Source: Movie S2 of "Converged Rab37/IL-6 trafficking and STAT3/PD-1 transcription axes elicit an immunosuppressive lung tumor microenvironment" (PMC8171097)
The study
Rab GTPases regulate vesicle trafficking and switch between a GTP-bound and a GDP-bound form. The authors use Rab37 knockout mice, cultured macrophages, T cells and patient samples to ask what Rab37 does in immune cells around lung tumours, including whether it has a role in how macrophages handle IL-6.

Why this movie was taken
It is one of a set of live confocal movies comparing empty vector, wild-type Rab37, a GTP-locked mutant (Q89L) and a GDP-locked mutant (T43N). This one shows the wild-type condition: RAW264.7 mouse macrophages expressing GFP-tagged wild-type Rab37 (green) and RFP-tagged IL-6 (red); pixels with both signals look yellow. Single merged panel, 488 and 561 nm lasers. The legend says one image per second for about 1 min; the printed clock runs from 0 to 1 min 3.5 s, and the file has 477 frames, more than that rate would give. Scale bar 10 µm.

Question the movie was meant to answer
Where are the Rab37 and IL-6 signals relative to each other, and how, if at all, do they change over about a minute?

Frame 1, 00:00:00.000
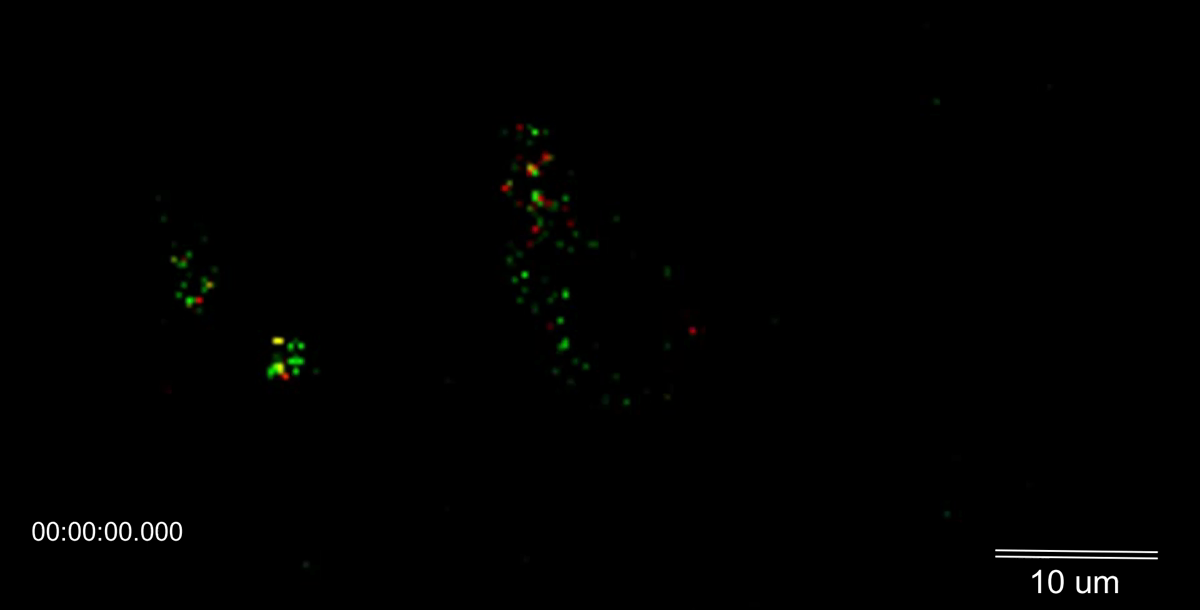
Macrophages make IL-6 in the endoplasmic reticulum, pass it through the Golgi and release it from small carriers; in RAW264.7 macrophages, these carriers travel by way of recycling endosomes (reviewed in PMC7072129). Rab GTPases help direct such traffic: in the GTP-bound form they sit on vesicle membranes and recruit motors, tethers and fusion machinery, and after GTP hydrolysis they can be extracted to the cytosol. Rab37 has been linked to exocytosis in other cells. Here wild-type Rab37, free to cycle, is tested for whether it rides with IL-6, and the locked mutants will show whether its nucleotide state matters.

At the start, both proteins are in discrete puncta. That alone does not put Rab37 on membranes: GFP in the empty-vector cells also looks punctate in this kind of display, whose black background would hide a diffuse pool. The largest population forms an arc over 15 µm long, probably cytoplasm curving around an unlabelled nucleus, though no cell outline is visible. Two compact clusters lie apart from it, perhaps in other cells. Most Rab37 puncta lack detectable IL-6, while IL-6 concentrates at one end of the arc, where some puncta overlap or abut Rab37. The compact clusters also hold a few strongly double-positive structures. Association is therefore partial, and at this resolution overlap could mean one shared vesicle or two close neighbours; movement together would favour sharing.

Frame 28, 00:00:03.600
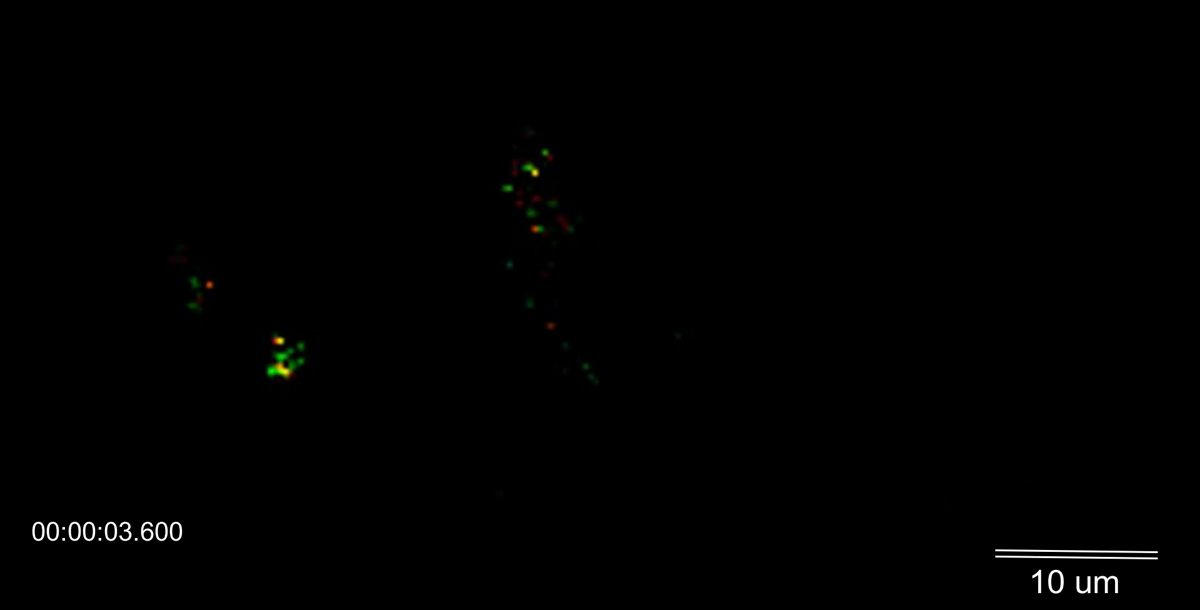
The brightest carriers holding both Rab37 and IL-6 barely move over these 3.6 s. The double-positive spots in the brighter compact cluster and at the IL-6-rich end of the arc stay within about half a micrometre of where they began. Such persistence makes chance overlap of fast-passing vesicles less likely, but two docked or tethered neighbours would look the same. These structures may be a recycling endosome or vesicles held on cytoskeleton; no long-range, motor-driven run is evident.

Meanwhile most dimmer puncta along the arc and in the other compact cluster fade or vanish, in both channels. About a third of each signal goes by 1.2 s and 40-50% by 2.4 s. Loss this broad and fast is hard to explain by exocytosis or by Rab37 leaving membranes, and a similar early drop occurs in both channels in the empty-vector and GTP-locked cells. Bleaching, focal drift or the way successive scans are combined for display is more likely, so the fading cannot be read as IL-6 release. Any Rab37 shed into the cytosol would not show on this black-clipped background. Single dim spots also change between neighbouring frames, making my initial impression of many Rab37-only vesicles less secure.

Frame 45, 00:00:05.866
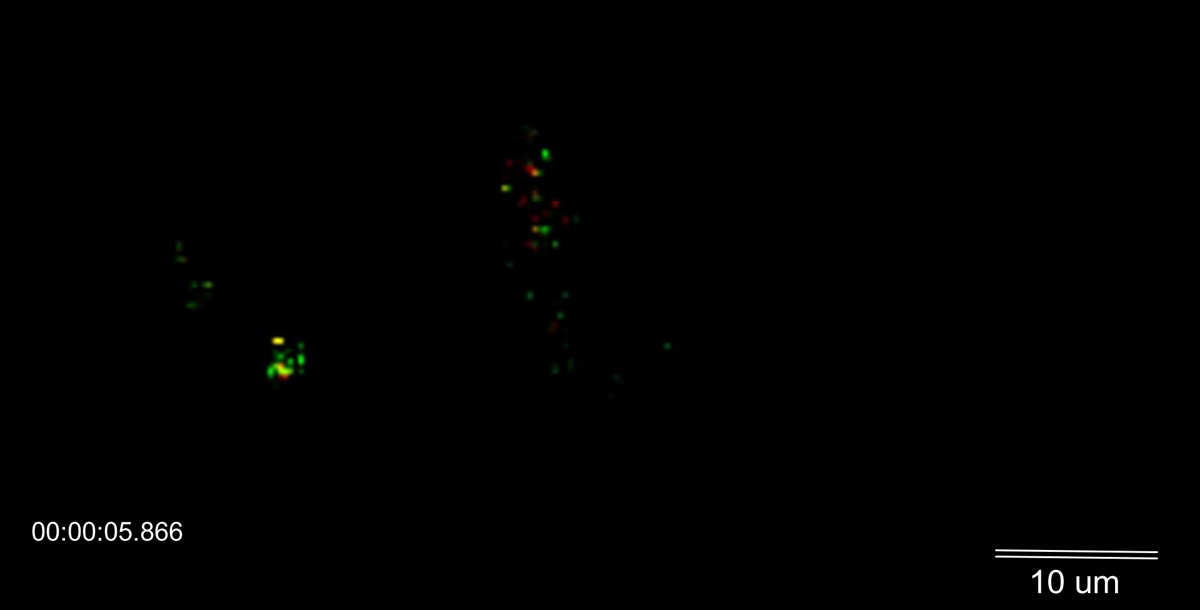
The macrophages keep their brightest Rab37/IL-6 structures anchored: in the brighter compact cluster, double-positive spots remain at two sites, and at the IL-6-rich end of the arc several spots hold position to within about half a micrometre. This supports docked or tethered compartments rather than vesicles on a motor-driven run.

What changes is the balance of the two proteins at fixed sites. One Rab37 spot at the arc's edge now also shows IL-6, a nearby double-positive spot has shifted toward IL-6 and lost its Rab37 neighbour, and an IL-6-rich spot in the dimmer cluster now shows mainly Rab37. Rab37 could be binding and leaving membranes, or different small vesicles could be passing through the same spot; weak signal and the two channels being captured at slightly different moments could also do this. The lack of a common direction argues against coordinated IL-6 loading or release.

Faint Rab37 puncta reappear along the arc's far arm, so some fading there is reversible, as expected for vesicles moving in and out of focus or flickering around detection. Total Rab37 is still only slightly above half its starting level, so the early drop as a whole has not been undone.

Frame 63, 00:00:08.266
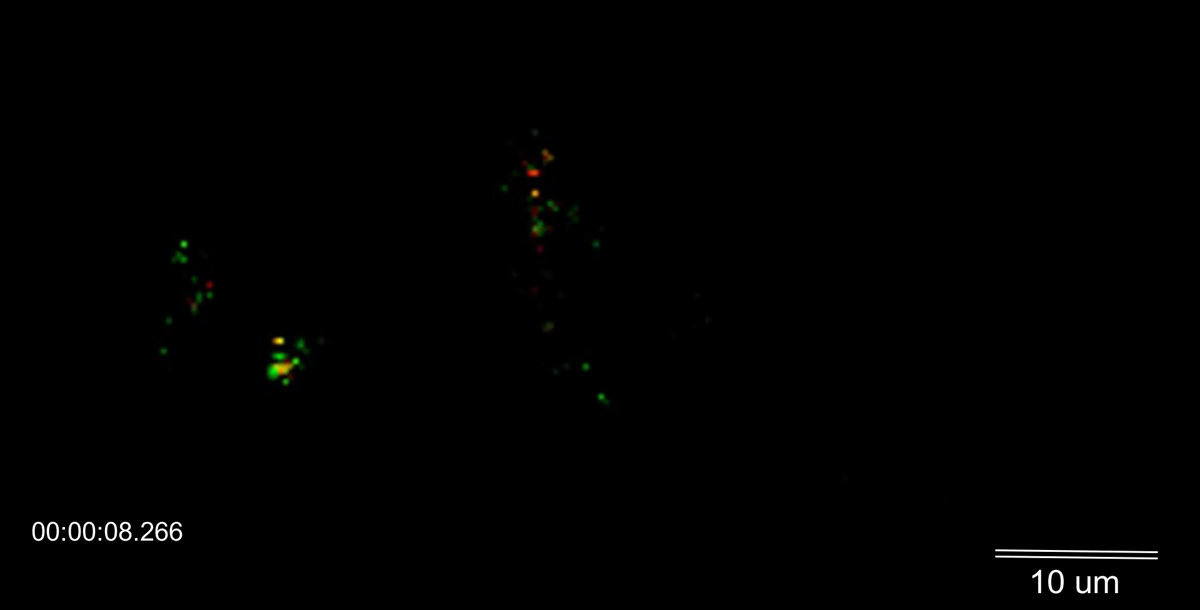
The macrophages keep their main Rab37/IL-6 structures in place while smaller vesicles around them turn over. In the brighter cluster, the isolated double-positive spot has not moved detectably since the last note, and the patch beside it stays put but now has an IL-6-rich core flanked by Rab37. That fits a stationary endosomal compartment with separate Rab37 and IL-6 domains, or a tight group of docked vesicles.

Along the arc, most scattered IL-6 puncta have gone, leaving a few bright ones at the IL-6-rich end. A Rab37-dominated spot there now carries mainly IL-6, whereas a double-positive spot in the dimmer cluster has given way to adjacent IL-6 and Rab37 puncta. These opposite changes could be Rab37 exchange or vesicles trading places. They show no net loading or release.

Rab37 puncta reappear in the dimmer cluster, so its dip was at least partly reversible and not only bleaching, although total Rab37 in the field stays near 60% of its start. Because new images arrive only every 1.2 s and each appears to blend two successive scans, vesicle identities and paths between updates remain uncertain.

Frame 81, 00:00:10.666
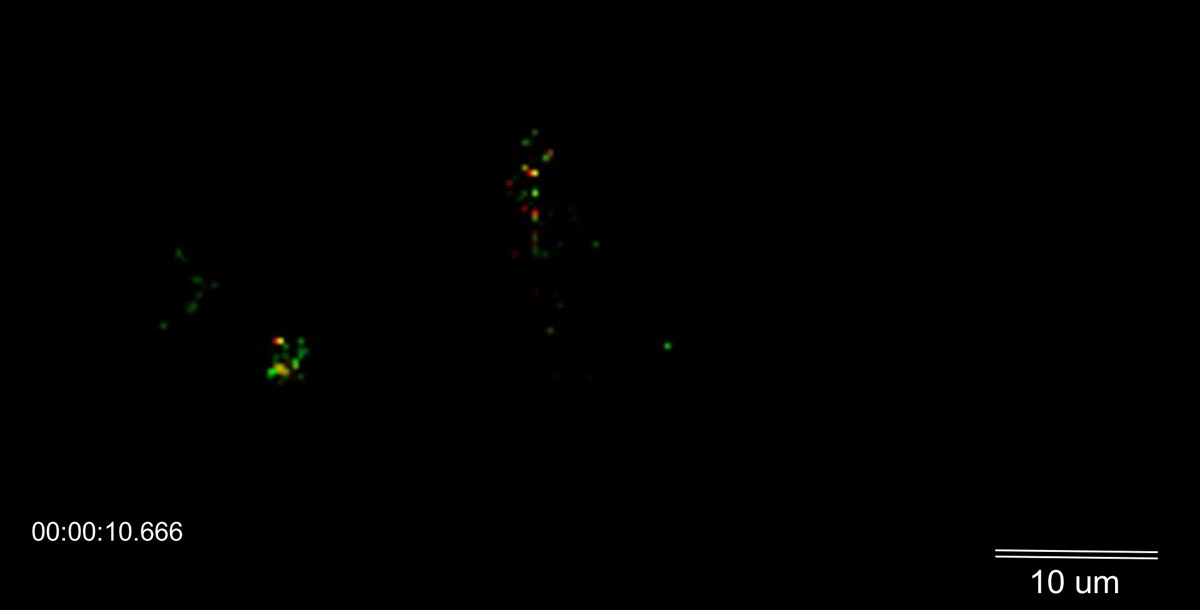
The macrophages still hold their main Rab37/IL-6 structures in place, but the two proteins keep changing relative to each other there. In the brighter cluster, the isolated spot now shows IL-6 alone on one side and both proteins on the other. That favours adjoining domains or touching vesicles over one uniformly mixed carrier, although the two sides lie only about 0.3 µm apart, at the limit of this image's detail. The neighbouring patch keeps its mixed core, while the small Rab37 puncta around it rearrange.

In the arc, an IL-6-dominated site has gained Rab37, while a double-positive site about 1.3 µm away now shows mostly Rab37. These different outcomes so close together fit local vesicle exchange better than uniform bleaching or coordinated release.

The dimmer cluster loses visible IL-6, but its Rab37 also dims, so focal drift could explain this. A bright Rab37 punctum without clear IL-6 appears about 5 µm from two that vanished in the far arm. It is already there at 8.4 s, one image after the other two were at their brightest, so a run would need at least 4 µm/s, faster than most motors carry vesicles. A separate vesicle entering focus is more likely.

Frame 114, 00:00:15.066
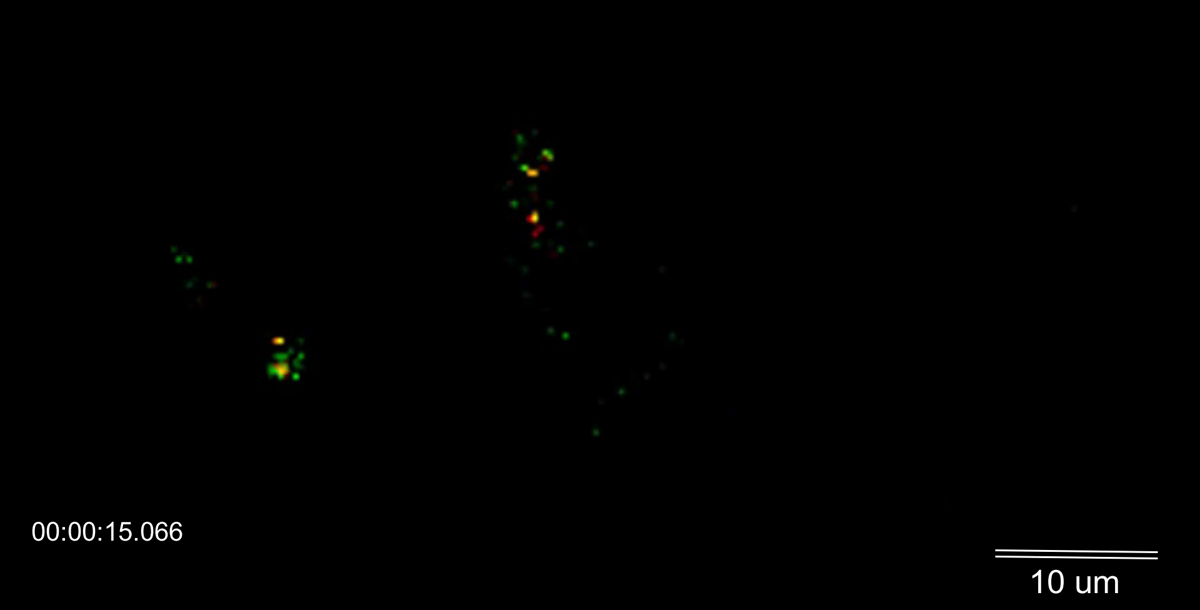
The macrophages show more Rab37/IL-6 overlap at their anchored structures over these 4.4 s, without obvious transport of those structures. In the brighter cluster, the isolated spot's IL-6-only side now also carries Rab37, and the neighbouring patch has a more compact double-positive core. At the arc's IL-6-rich end, one split site is now mixed, while an IL-6-dominated site about 2.6 µm away has become strongly double-positive, with IL-6-only puncta beside it.

Rab37 recruitment or Rab37 vesicles docking onto IL-6 compartments could do this. A bright Rab37 punctum between the two arc sites has disappeared and might have joined one, but no path is seen. Earlier reversals at these sites caution against calling this lasting loading, and overlap still does not prove a shared membrane.

In the far arm, the bright Rab37 punctum stayed within about 1 µm of where it appeared before dimming away, and several dim Rab37 puncta appear along the arm with little or no IL-6. Their scattered appearance, and the lack of any run by the bright one, fit focal change or local turnover better than motor-driven transport. Lone IL-6 puncta also flash up far from the clusters for two images and vanish in place, so they are not traced export.

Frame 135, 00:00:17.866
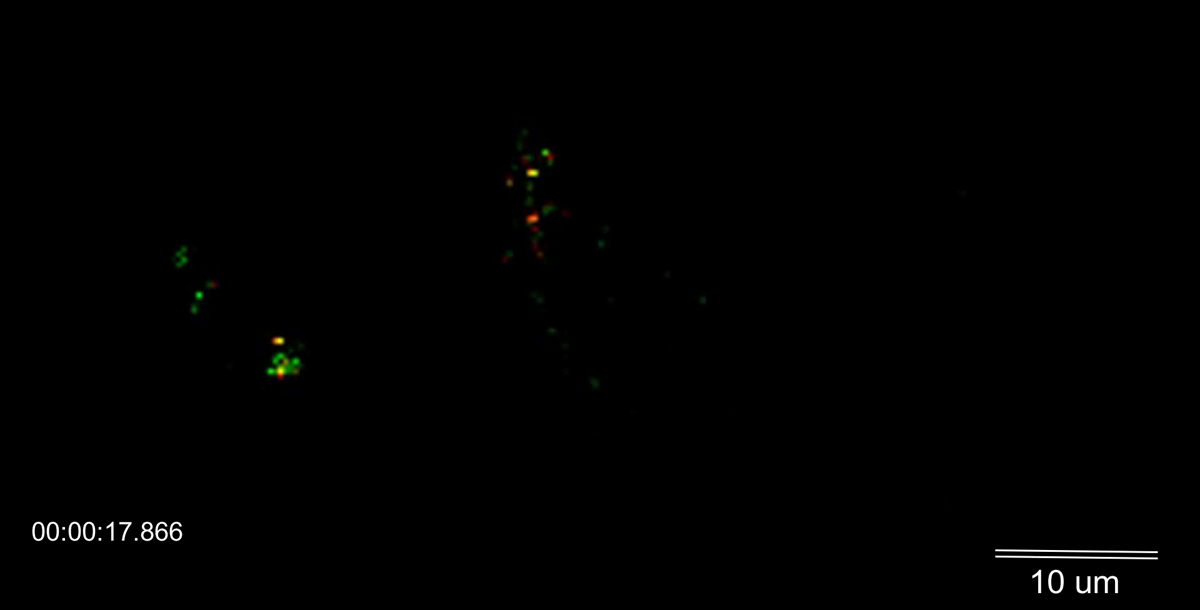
The macrophages still hold their main Rab37/IL-6 structures in place, but the rise in overlap from the last note does not persist everywhere. In the arc, the site that had become strongly double-positive is again dominated by IL-6, while the one about 2.6 µm away has become evenly mixed and lost its adjacent Rab37 punctum. Such opposite outcomes fit Rab37 exchange or small vesicles trading places at each compartment better than progressive loading or coordinated release.

In the brighter cluster, the isolated spot is essentially unchanged. The nearby patch keeps a smaller double-positive core, with IL-6 at one edge, and Rab37 now outlines a ring roughly 0.7 µm across. This could be the rim of an endosome, but several neighbouring vesicles would look the same at this resolution.

The dimmer cluster gains two clear Rab37 puncta without detectable IL-6, while the far arm loses several. These opposite changes argue against uniform bleaching; local focus change or vesicle turnover remains possible, with no traceable paths.

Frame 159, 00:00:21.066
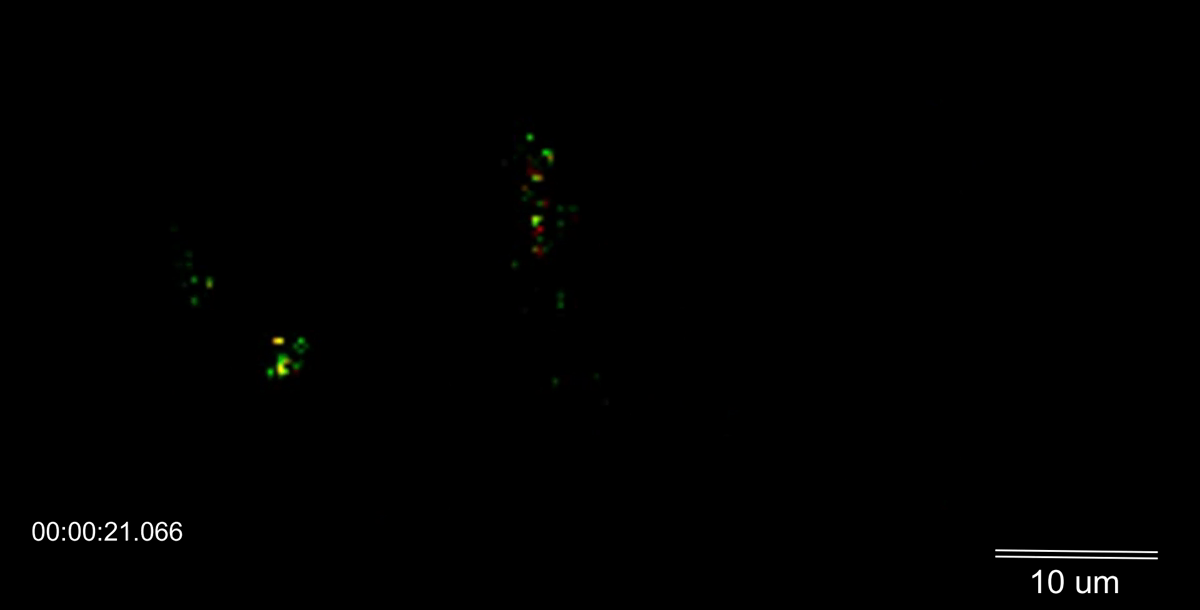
The macrophages keep their anchored Rab37/IL-6 compartments, and Rab37 becomes more prominent at several of them. In the brighter cluster, the isolated double-positive spot is unchanged, while the nearby patch's double-positive core widens into a curved shape and its Rab37 ring is lost. In the arc, the IL-6-dominated site is now rich in Rab37, with IL-6-only puncta still beside it, and the evenly mixed site has dimmed in both channels. In the dimmer cluster, a split pair has become one mixed spot.

Local Rab37 recruitment or docking of Rab37 vesicles could explain these gains, but earlier reversals mean they may not last.

A similar Rab37 ring now lies about 1.5 µm from the lost one, where faint Rab37 was already visible, so it need not have moved there. Because such rings come and go in weak signal, my endosome-rim reading looks less secure; image processing could make them. The far arm again loses most Rab37 puncta, without visible paths or evidence of release.

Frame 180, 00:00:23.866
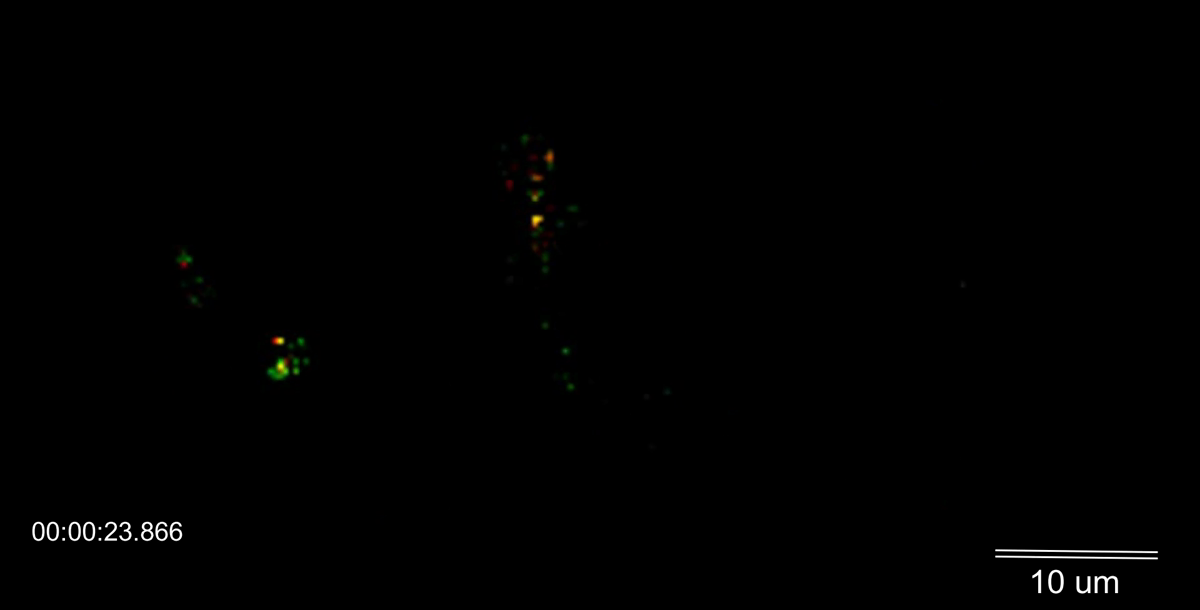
The macrophages keep their Rab37/IL-6 compartments anchored, but the balance at several sites swings back toward IL-6. At the arc's IL-6-rich end, the Rab37-rich site is now evenly mixed because its IL-6 rises by about two-thirds while its Rab37 falls only slightly. One about 2.6 µm away instead keeps its IL-6, loses about half its Rab37 and becomes IL-6-dominated, and a bright spot that was almost only Rab37 now carries mostly IL-6. Rab37 dissociation alone could not add IL-6 at the first and last of these, so IL-6 vesicles probably arrived, docked nearby or entered focus.

In the brighter cluster, the isolated spot again splits into IL-6 alone and a double-positive part. In the nearby patch, IL-6 lies on the opposite side of the mixed core, so one fixed channel offset cannot explain both. This supports adjoining domains or touching vesicles. Rab37 now forms a crescent beside that core, and the second ring has broken into puncta.

The dimmer cluster loses its mixed spot, while adjacent Rab37 and IL-6 appear about 2 µm away. Far-arm Rab37 puncta return, with no visible paths, so turnover or focus remains likelier than lasting loading or release.

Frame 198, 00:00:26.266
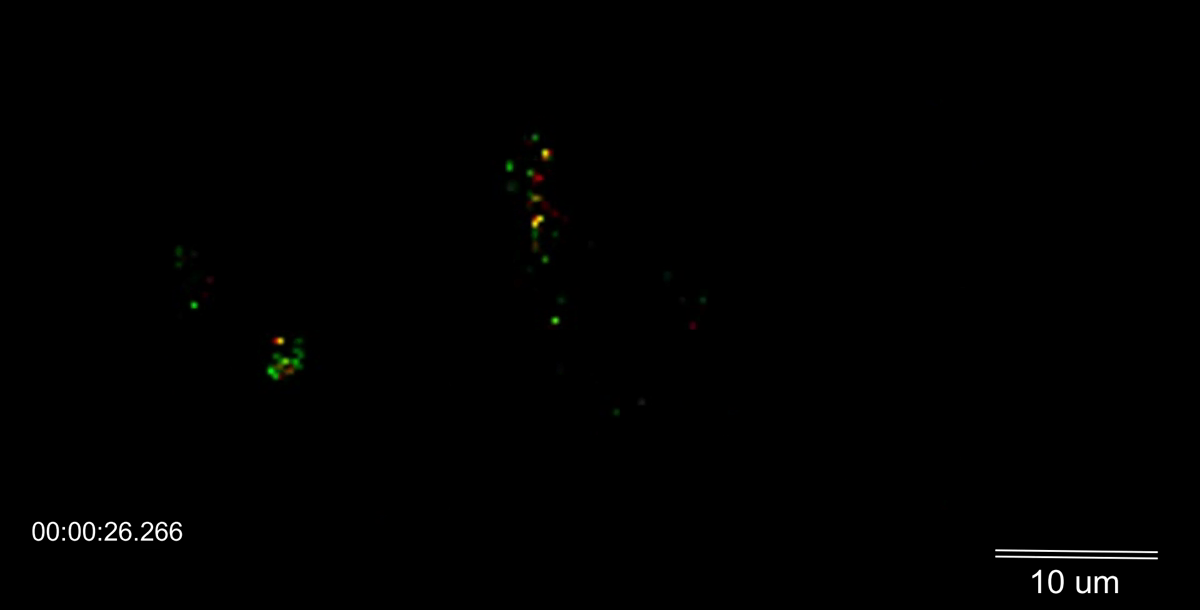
The macrophages reorganise one Rab37/IL-6 compartment while its neighbour holds still. In the brighter cluster, the patch's double-positive core gives way to several Rab37 puncta with dim IL-6 among them, and the Rab37 crescent is gone. The isolated split spot, about 1.6 µm away, keeps its place and arrangement, so bleaching or focal drift across the whole cluster is unlikely. A group of vesicles rearranging, or one endosome tilting or breaking up, would fit. IL-6 spreads and dims within the patch with no departing carrier seen, so this is not evidence of secretion.

At the arc's IL-6-rich end, one IL-6-dominated site becomes strongly double-positive, while another about 1.5 µm away loses its visible Rab37. This again suggests local exchange, not coordinated loading.

A single Rab37 punctum with little IL-6 brightens in the dimmer cluster. In the arc's trailing part, near the far arm, another becomes bright in Rab37 over two images at a fixed position and carries clear, weaker IL-6, so double-positive sites are not confined to the arc's IL-6-rich end. Faint puncta also appear across the arc's opening, modestly supporting cytoplasm around an unlabelled nucleus.

